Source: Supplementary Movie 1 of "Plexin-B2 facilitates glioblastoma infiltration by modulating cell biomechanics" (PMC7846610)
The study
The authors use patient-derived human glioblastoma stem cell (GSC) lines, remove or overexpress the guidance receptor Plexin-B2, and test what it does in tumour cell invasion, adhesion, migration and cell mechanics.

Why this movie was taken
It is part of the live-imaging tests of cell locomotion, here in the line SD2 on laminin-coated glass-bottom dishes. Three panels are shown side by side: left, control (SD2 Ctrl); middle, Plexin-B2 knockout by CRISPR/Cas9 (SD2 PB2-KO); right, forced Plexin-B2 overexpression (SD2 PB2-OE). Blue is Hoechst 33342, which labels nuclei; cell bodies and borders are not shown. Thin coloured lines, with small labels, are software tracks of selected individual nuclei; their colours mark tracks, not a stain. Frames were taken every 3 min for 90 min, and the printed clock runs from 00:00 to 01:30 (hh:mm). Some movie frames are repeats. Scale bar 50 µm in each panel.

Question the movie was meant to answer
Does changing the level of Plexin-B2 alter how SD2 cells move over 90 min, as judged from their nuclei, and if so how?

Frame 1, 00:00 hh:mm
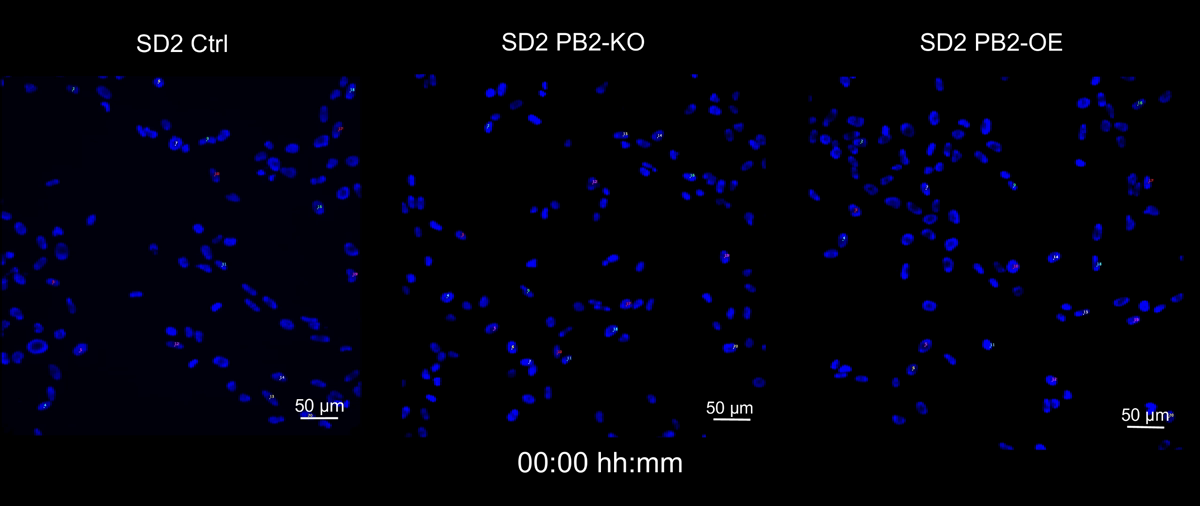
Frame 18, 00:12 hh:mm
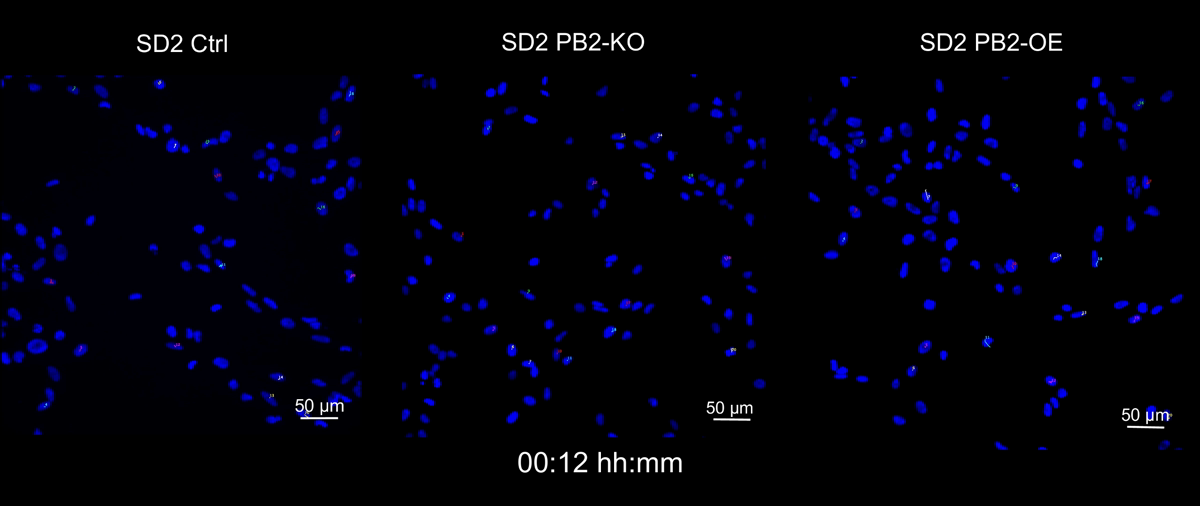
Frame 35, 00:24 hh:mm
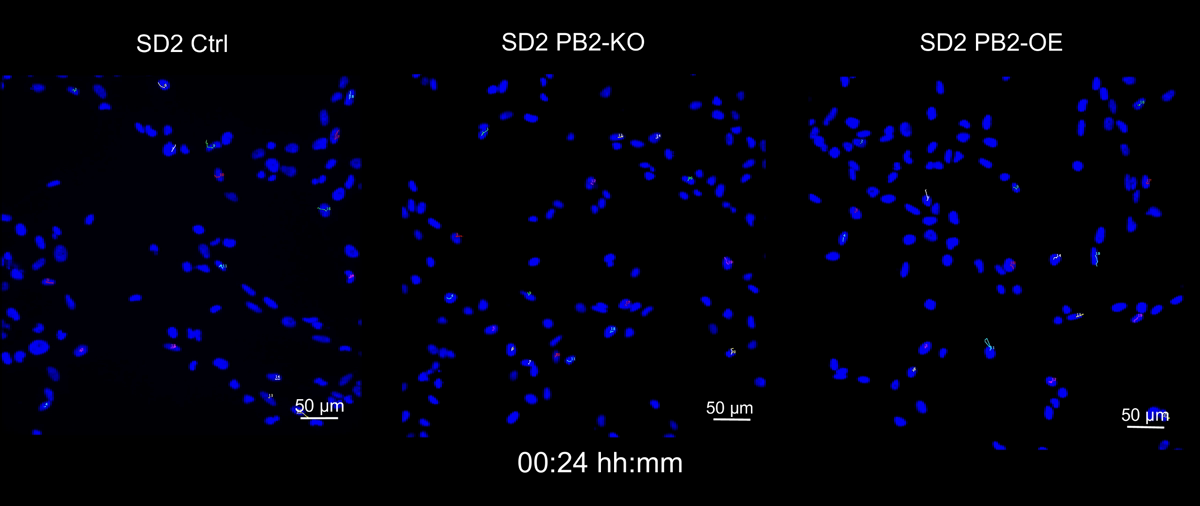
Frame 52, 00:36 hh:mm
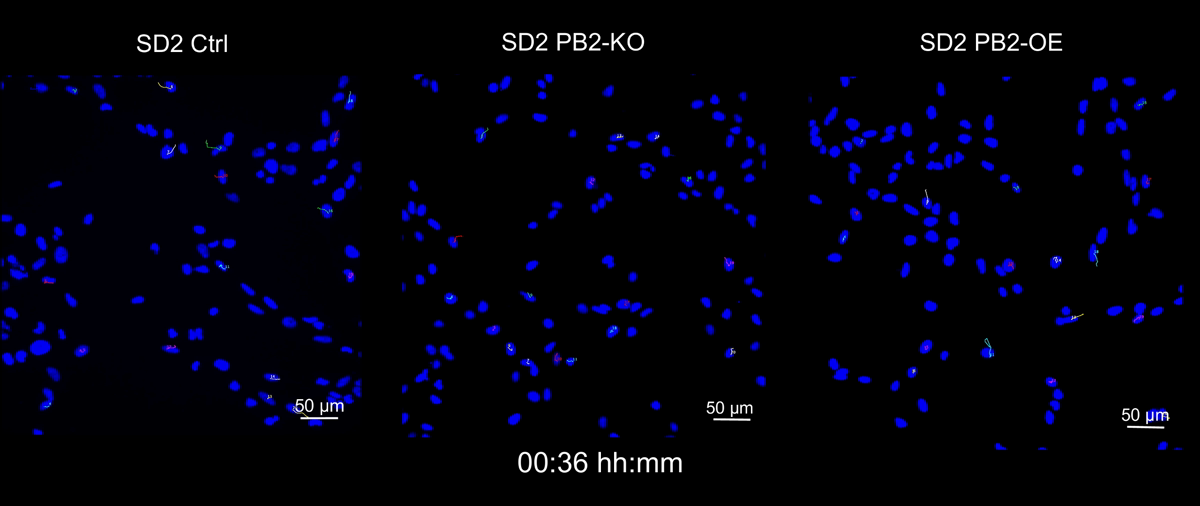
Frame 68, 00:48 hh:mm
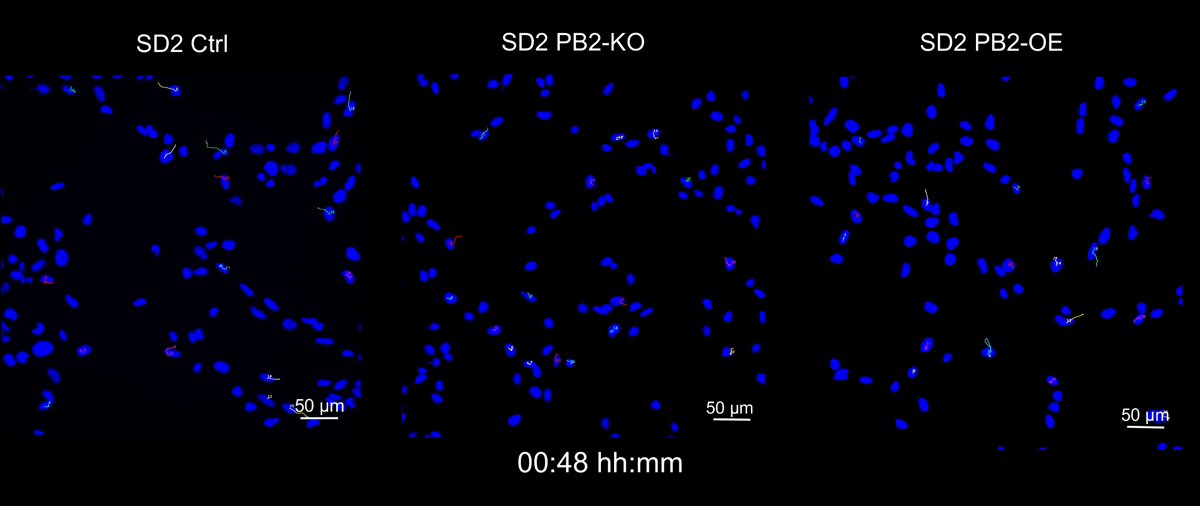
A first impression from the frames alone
The drawn tracks rank the genotypes differently from the whole populations. Seen: long trails cluster among tracked controls, while several of the farthest-moving knockout nuclei carry no track. Examples are the isolated cell above the left-hand group, the cell leaving the middle trio and the cell approaching the top pair. Earlier counts of about 80 nuclei per field, after drift removal, gave medians near 9 µm (control), 14 µm (knockout) and 10 µm (overexpressor). The tracked subset put controls highest. Inference: track selection may hide a weak brake function of Plexin-B2 on laminin, or this knockout field may be unusual by chance.

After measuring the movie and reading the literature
Tracked control nuclei outrun their untracked neighbours
In both movies of labelled nuclei, the handful of control glioblastoma nuclei picked for tracking moved about three times as far as their untracked neighbours while the knockout nuclei picked did not, so following nearly all nuclei removes (SD3) or reverses (SD2) the slow-down the tracks suggest, though one field per condition cannot show what the gene really does.

Do the nuclei chosen for tracking speak for their fields? For controls they do not, in 2 of 2 nuclear movies. What cannot be tested here is replication: there is one field per genotype, and the authors' source values were not available.

I segmented and linked nuclei through all 31 time points and removed drift. Where a track is drawn, my path falls within 1.4 px of it. Over 90 min the median SD2 nucleus moved 8.3 µm in control, 15.1 in knockout and 9.0 in overexpressor. Short steps from every fragment and spatial blocks agree, as does image decorrelation without tracking.

The tracked SD2 nuclei rank the other way. Tracked controls (n=14) moved 20.9 µm against 7.4 for 68 untracked; 8 of 14 but only 5 of 68 went beyond 20 µm. In knockout the difference is opposite but not significant, 11.8 (n=17) against 16.7 (n=71), p=0.14. The genotype-by-selection interaction has p=0.0001, and 0 of 20,000 random subsets matched the tracked gap. The contrast concerns net displacement: by path length tracked controls and knockouts do not differ (p=0.51), although the interaction remains. Some tracks are drawn in blue and vanish over nuclei; one of the first reader's three 'untracked' cells is in fact tracked.

SD3 shows the same selection: control 22.7 (n=10) against 6.9 (n=46), knockout 6.5 against 10.7 (p=0.12); interaction p about 0.01. SD3 nuclei clump, so this is weaker.

The proposed brake fares worse. SD3 knockouts move about as far as controls, and overexpressors move farthest. In membrane movies SD2 knockout is less dynamic than control, SD3 knockout more so. Directions that change between single fields suggest field or well variation. These movies establish neither a brake nor a slow-down.

The paper reports reduced knockout locomotion from 90 nuclei per condition, gives no selection rule and was not blinded. Supplementary Fig. 6e shows three membrane-labelled cells per condition. The SD2 bars resemble tracked net displacements, but 'distance' is undefined and about 70 nuclei per condition are unseen, so I cannot call the chart wrong. Why these nuclei were chosen is unknown; intent is not at issue.

That chosen subsets overstate migration is known (PMC2858025). Left as new is a bias that differs by genotype with the sign of the claim. A brake is known in macrophages (PMC3179467). Needed: blind tracking of every nucleus in replicate fields, field as the unit, with re-expression.

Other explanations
(1) Plexin-B2 is a brake on SD2 cells on laminin. For: one SD2 field. Against: SD3 nuclei show no clear KO gain, SD2 membrane movie shows KO less dynamic (30-min correlation 0.80 vs 0.73), SD2 OE is no slower than control and SD3 OE is fastest (15.5 µm); KO aggregates disperse less on laminin (Fig. 4a text; Supplementary Fig. 6a). 0.12. (2) Field, well or clone variation explains the KO direction: fits directions that change between movies; untested without replicates. 0.75. The remaining 0.13: loss truly slows cells, as published, and these fields are exceptions. (3) Tracker error or survivorship: against, trail agreement, all-fragment steps, decorrelation. 0.03 in SD2; higher in SD3, where nuclei clump and 53-61 of about 85-90 controls were followed. (4) Innocent choice of clear nuclei: in KO tracked nuclei are larger (198 vs 160 µm², p=0.002), brighter (p=0.018), more central (p=0.007); these features do not predict movement there (p>0.1), and matched or interior untracked KO nuclei still move 15.6-19.2 µm. Controls show no such difference, so it does not explain the control bias; area does correlate weakly with movement in control (rho 0.29) (before blue tracks were added). (5) Drift or scale: raw and corrected all-nuclei orders agree.

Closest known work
Nearest, opened: PMC2858025. Ten observers blind to treatment chose 20 'representative' Panc-1 cells per video; subsets tended to overestimate the population's migration. Same: about 20 chosen cells overstate movement. New here: in two published movies the bias is strong in control, absent or reversed in KO, and has the sign of the stated effect. PMC3179467, opened: Plxnb2-/- macrophages are faster on glass ('motility brake'); same direction as the SD2 KO field, other cell type. PMC8211449, opened: mutant multipolar granule neurons more motile, bipolar speed unchanged. Not opened, abstract openings only: PMC4466685 (Plexin-B2 promotes glioma invasive migration), PMC8517024, PMC9106520.

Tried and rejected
Drift, scale, brightness, nuclear size, edge position, crowding, survivorship and linking parameters as causes. First classification missed dark-blue tracks and was corrected; one or more blue tracks per panel (up to three in OE) and a few tracked nuclei with broken paths remain unassigned, and blue tracks were not sought in SD3. Path length does not separate tracked Ctrl from KO (p=0.51; 15-min path p=0.24). KO selection alone is not significant in either line. A sensitivity run returned nothing and was replaced.

